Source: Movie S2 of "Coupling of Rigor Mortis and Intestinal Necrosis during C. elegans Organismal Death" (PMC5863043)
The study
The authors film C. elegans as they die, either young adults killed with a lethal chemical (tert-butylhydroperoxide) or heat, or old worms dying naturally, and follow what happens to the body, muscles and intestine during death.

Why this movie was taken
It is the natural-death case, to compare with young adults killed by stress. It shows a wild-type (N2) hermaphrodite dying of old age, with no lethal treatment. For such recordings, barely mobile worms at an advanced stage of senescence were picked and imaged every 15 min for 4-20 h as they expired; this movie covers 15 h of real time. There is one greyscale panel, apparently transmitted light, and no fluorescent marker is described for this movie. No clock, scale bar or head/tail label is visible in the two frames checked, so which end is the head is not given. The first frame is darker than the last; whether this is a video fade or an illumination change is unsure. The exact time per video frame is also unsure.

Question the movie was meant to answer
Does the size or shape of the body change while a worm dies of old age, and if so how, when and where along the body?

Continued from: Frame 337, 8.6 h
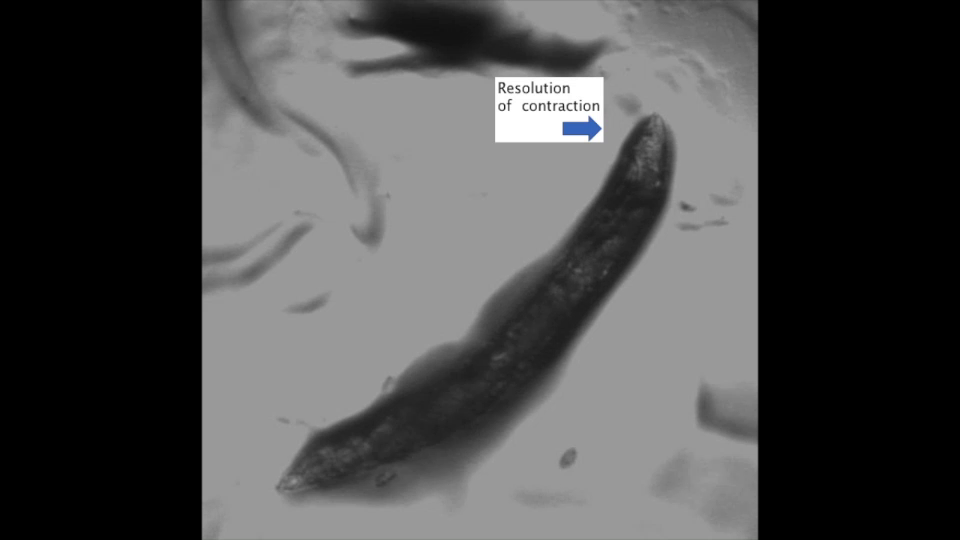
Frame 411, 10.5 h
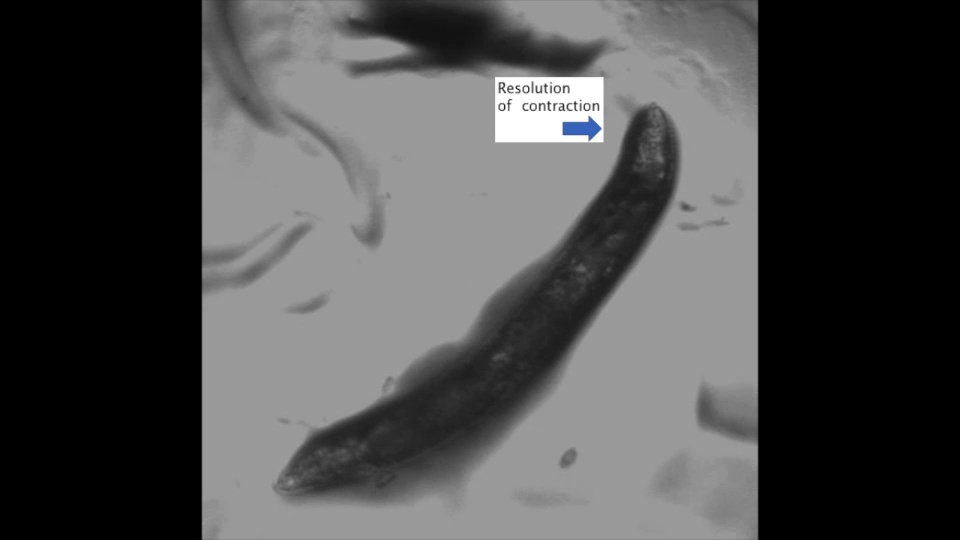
The worm keeps releasing its contraction, so the slowing I saw towards 8.6 h was not the end of it. The marked end advances in small steps of the same direction throughout, adding roughly 2% of body length. The presumed pharyngeal bulb and nearby granules move with it, while granules further back in the trunk barely shift, so the extension arises mainly between them.

Relaxation is probably uneven across the muscle rows: as the end lengthens, its outer flank bulges and its inner flank becomes more concave, partly restoring a bend towards the side of the original hook. Uneven cuticle recoil or a slight roll could also contribute.

The far end now also looks slightly fuller and reaches outward a little, perhaps because fluid pressure is pushing both ends as muscle tension falls. Midbody width changes little and no leakage is visible, suggesting that the cuticle still contains the body fluid. Such slow, steady yielding fits progressive loss of crossbridge or sarcomere strength, but the movie cannot show its molecular cause.

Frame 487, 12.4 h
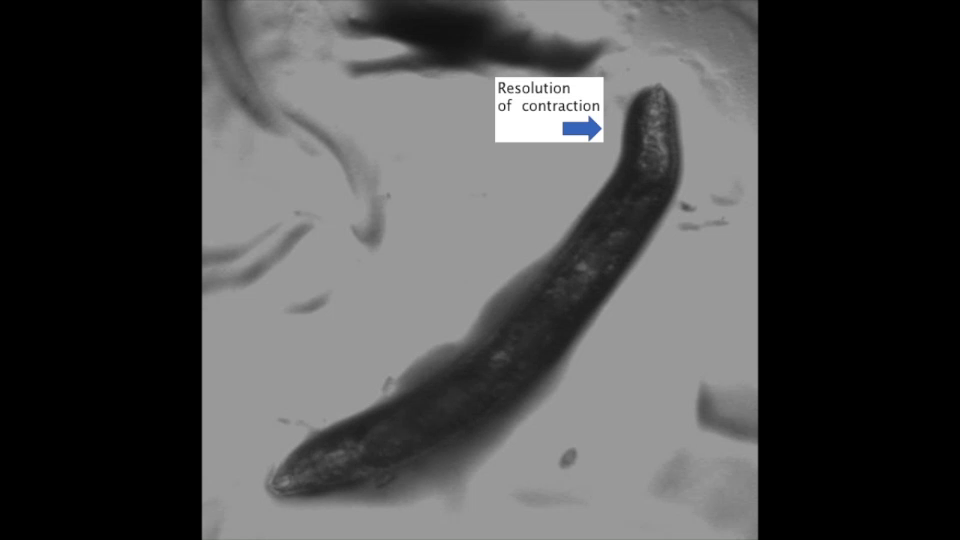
The worm is relaxing faster, and its head is now lengthening both ahead of and behind the presumed pharyngeal bulb. The tip creeps until about 11.1 h, then advances in fairly even steps, adding roughly 3% of body length. The bulb moves forward by about 2% and the front of the gut by a little over 1%, while granules further back barely shift. The stretch I placed between bulb and trunk at 10.5 h therefore continues, and the clear region, which had stayed short, now extends as well. Muscle nearer the nose has probably begun to yield later than muscle over the anterior gut, letting internal pressure and cuticle recoil extend each in turn.

This end changes from a blunt cone to a longer, more parallel-sided finger, and the bend at its base sharpens again. Inside it, paired streaks leading to a rounded granular body look like a pharynx drawn out lengthwise, which strengthens the head assignment.

The far end reaches out by about 1%, fastest near 10.9-11.4 h, and becomes rounder. Midbody width hardly changes, so the body is probably still holding its fluid, although swelling by water uptake could also help push both ends outward.

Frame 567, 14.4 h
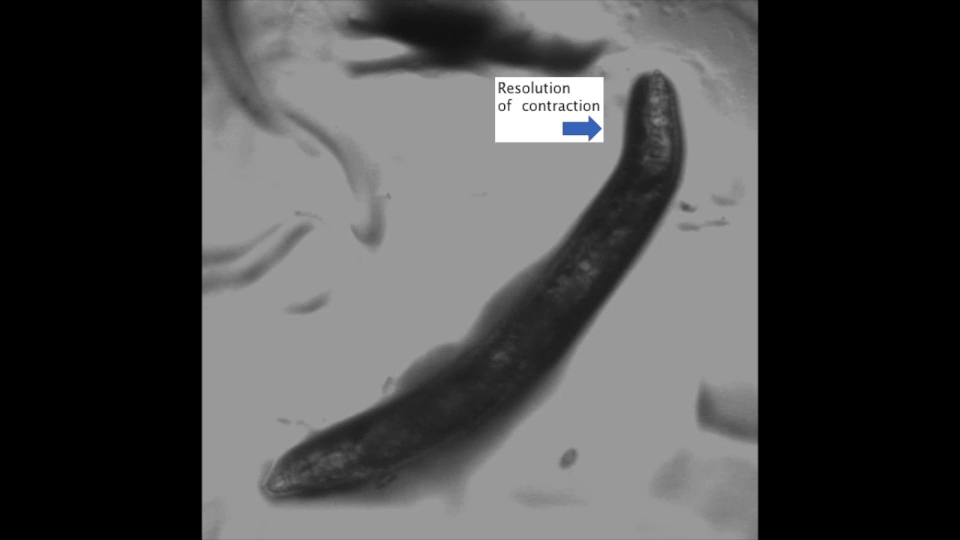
The worm is still relaxing, and both ends are lengthening together. The tip of the head advances with no sign of a plateau, adding about 2.5% of body length; it slows after about 12.6 h and quickens again from about 13.8 h. The presumed pharyngeal bulb moves forward too, by 1-2%, while granules in the trunk barely move. The head is thus extending both ahead of the bulb and between the bulb and the trunk. The probable tail creeps outward by about 1%, a little faster after 13.4 h, and the granular tissue behind its tip follows by about half as much.

Body-wall muscle at both ends has probably become too weak to resist cuticle recoil and internal pressure. Midbody width scarcely changes, which argues against large fluid loss, although slow water uptake could still help push the ends out. The one-directional motion fits gradual yielding of attached crossbridges or weakened sarcomeres better than renewed movement.

The bulb's round outline gives way to finer cross-lines, perhaps from stretching or disorganising pharyngeal tissue, but a slight roll or focus change could do the same.

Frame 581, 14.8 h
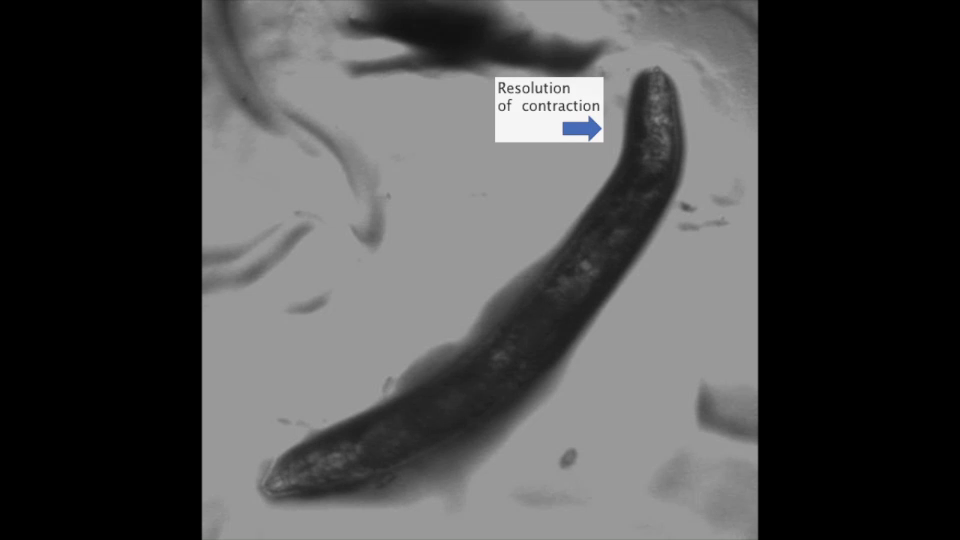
The worm is still relaxing at its head. The tip advances by roughly half a percent of body length, mostly before about 14.7 h, at a pace at least as fast as over the previous two hours. The last frames match because they repeat one image, so they do not show that relaxation has finished; the fading label is only annotation.

The presumed bulb follows the tip by about half as much, and the front of the gut by less, while granules deeper in the trunk stay put. The stretch is therefore still shared between the clear region and the anterior gut behind it, where weakened body-wall muscle is probably yielding to cuticle recoil and internal pressure. The probable tail creeps outward by no more than 0.2%, and midbody width holds, with no visible leakage.

A tiny rounded knob now stands out at the advancing tip, in line with the pale central strand. It may be the lips and mouth opening leading into the pharynx, which would further support this being the head.

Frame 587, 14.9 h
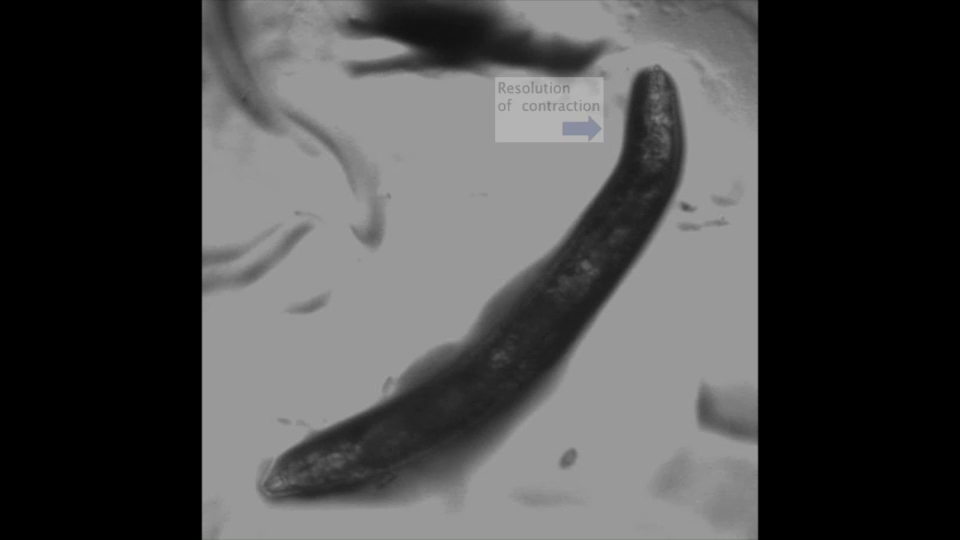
The worm shows almost no further relaxation over this short interval. At most, the tip of the marked end advances by about 0.2% of body length and its small terminal knob stands slightly clearer. That is close to the limit of detection, but it matches what one imaging step would give at the recent pace. The result is therefore compatible with body-wall muscle still yielding slowly to cuticle recoil and internal pressure, and does not show that the worm has reached its final resting length.

The presumed pharyngeal region, the trunk granules and the probable tail keep their places, and midbody width is unchanged. The regained length is held without recoil, as expected if relaxed muscle no longer pulls strongly against the cuticle. The body wall still looks intact, with no visible leakage, so late relaxation here has not been accompanied by gross collapse. Stillness alone cannot establish when the animal died.

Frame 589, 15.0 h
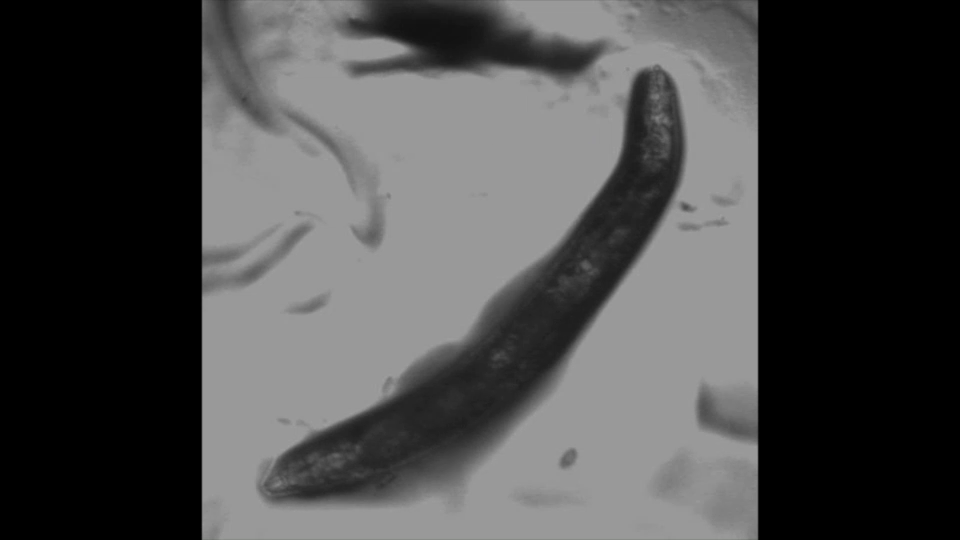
The worm does not visibly change in this last interval: the tip of the head, the presumed pharyngeal region, the trunk granules and the probable tail all match 14.9 h, and only the authors' label has gone. These frames repeat one image, so this does not show that relaxation has finished.

Over 15 h, then, old-age death did change body shape, slowly and mostly at the head. Small to-and-fro head movements faded out by about 3 h. The head began to draw back at about 3.3 h, contracted mainly between about 4 and 5.6 h, and started to release behind the pharyngeal bulb from about 6.7 h, its tip following from 7.2 h. The tail shortened much less, until about 7 h. Both ends then lengthened gradually while midbody width barely changed. This sequence resembles rigor and its resolution: muscle tension rises, persists, then yields to cuticle recoil and internal pressure. Calcium rise, ATP loss and proteolysis remain guesses here.

The body wall still looks intact at the end. If the loss of movement is taken as death, it falls near 3 h, just before the contraction, but images this far apart cannot rule out later twitches.

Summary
Four strips of body-wall muscle pull lengthwise against an elastic cuticle and pressurised body fluid, so changes in muscle tension alter the worm's length and posture. The marked end is almost certainly the head: a clear region and a rounded, pharynx-like bulb lie ahead of the dark gut. Until about 3 h the head made small to-and-fro movements, fading with time, while it unbent and the trunk lay still. From about 3.3 h these gave way to a one-way pull that drew the pharynx back, shortening the head clearly between about 4 and 5.6 h. The tail shortened much less and later, until about 7 h. Release began behind the bulb from about 6.7 h, before the tip moved at 7.2 h. The head then filled out and lengthened, faster after about 11.1 h, and the tail followed more modestly. Both were still extending at the end.

Slow rise, plateau and one-directional yielding resemble rigor and its resolution, probably as locked muscle gives way to cuticle recoil and fluid pressure. Calcium rise, ATP loss and proteolysis cannot be seen here.

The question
Largely answered for this animal. Body size and shape do change, mainly at the head. Along the midline the worm is about 5% shorter at 5.6-7.2 h than at 3.1 h, close to its starting length by 10.5 h, and about 8% longer at 15.0 h. The front half supplies about three quarters of the regained length. Straight tip-to-tip distance would miss the shortening because the worm also unbent. Midbody width stays within a few percent, while the anterior trunk and the tail end become fuller, by perhaps 8-10%; the dark margin makes these widths uncertain.

In earlier work, death of old worms was taken as the end of movement (PMC3720247), which here would fall near 3 h, just before the contraction. The final resting length is unresolved. The clock is also approximate: the file holds about 94 distinct images, more than 15 h at one per 15 min would give.

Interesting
1. The worm overshoots its pre-contraction length by about 8%, with fuller ends and an unchanged midbody. It may lose resting muscle tone, take up water as osmoregulation fails, or flatten less than before. I am sure of the extra length, but unsure of swelling. The study's video abstract shows young adults killed with tert-butylhydroperoxide also ending slightly longer than they began. Cuticle-marked worms imaged in 3D at different osmolarities would separate the causes.

2. The two ends are out of step: the head stops shortening near 5.6 h but the tail not until about 7 h. Release then starts over the anterior gut, pushing the bulb forward into a clear region that keeps shortening until about 8.6 h; later, both regions stretch. A head-to-tail order fits the anterior-to-posterior wave of intestinal death seen in old worms (PMC3720247), but the tail's shift is small. Muscle calcium and ATP sensors with labelled sarcomeres, tracked cell by cell, would test this.

3. Reversing head movements give way to steady contraction within a few images. Motor input may fail just as muscle begins to lock, or the surface film may have nudged the head earlier. The change in motion is clear; its cause is a guess. Faster imaging of motor-neuron and muscle calcium, with paralysed live controls, would help.

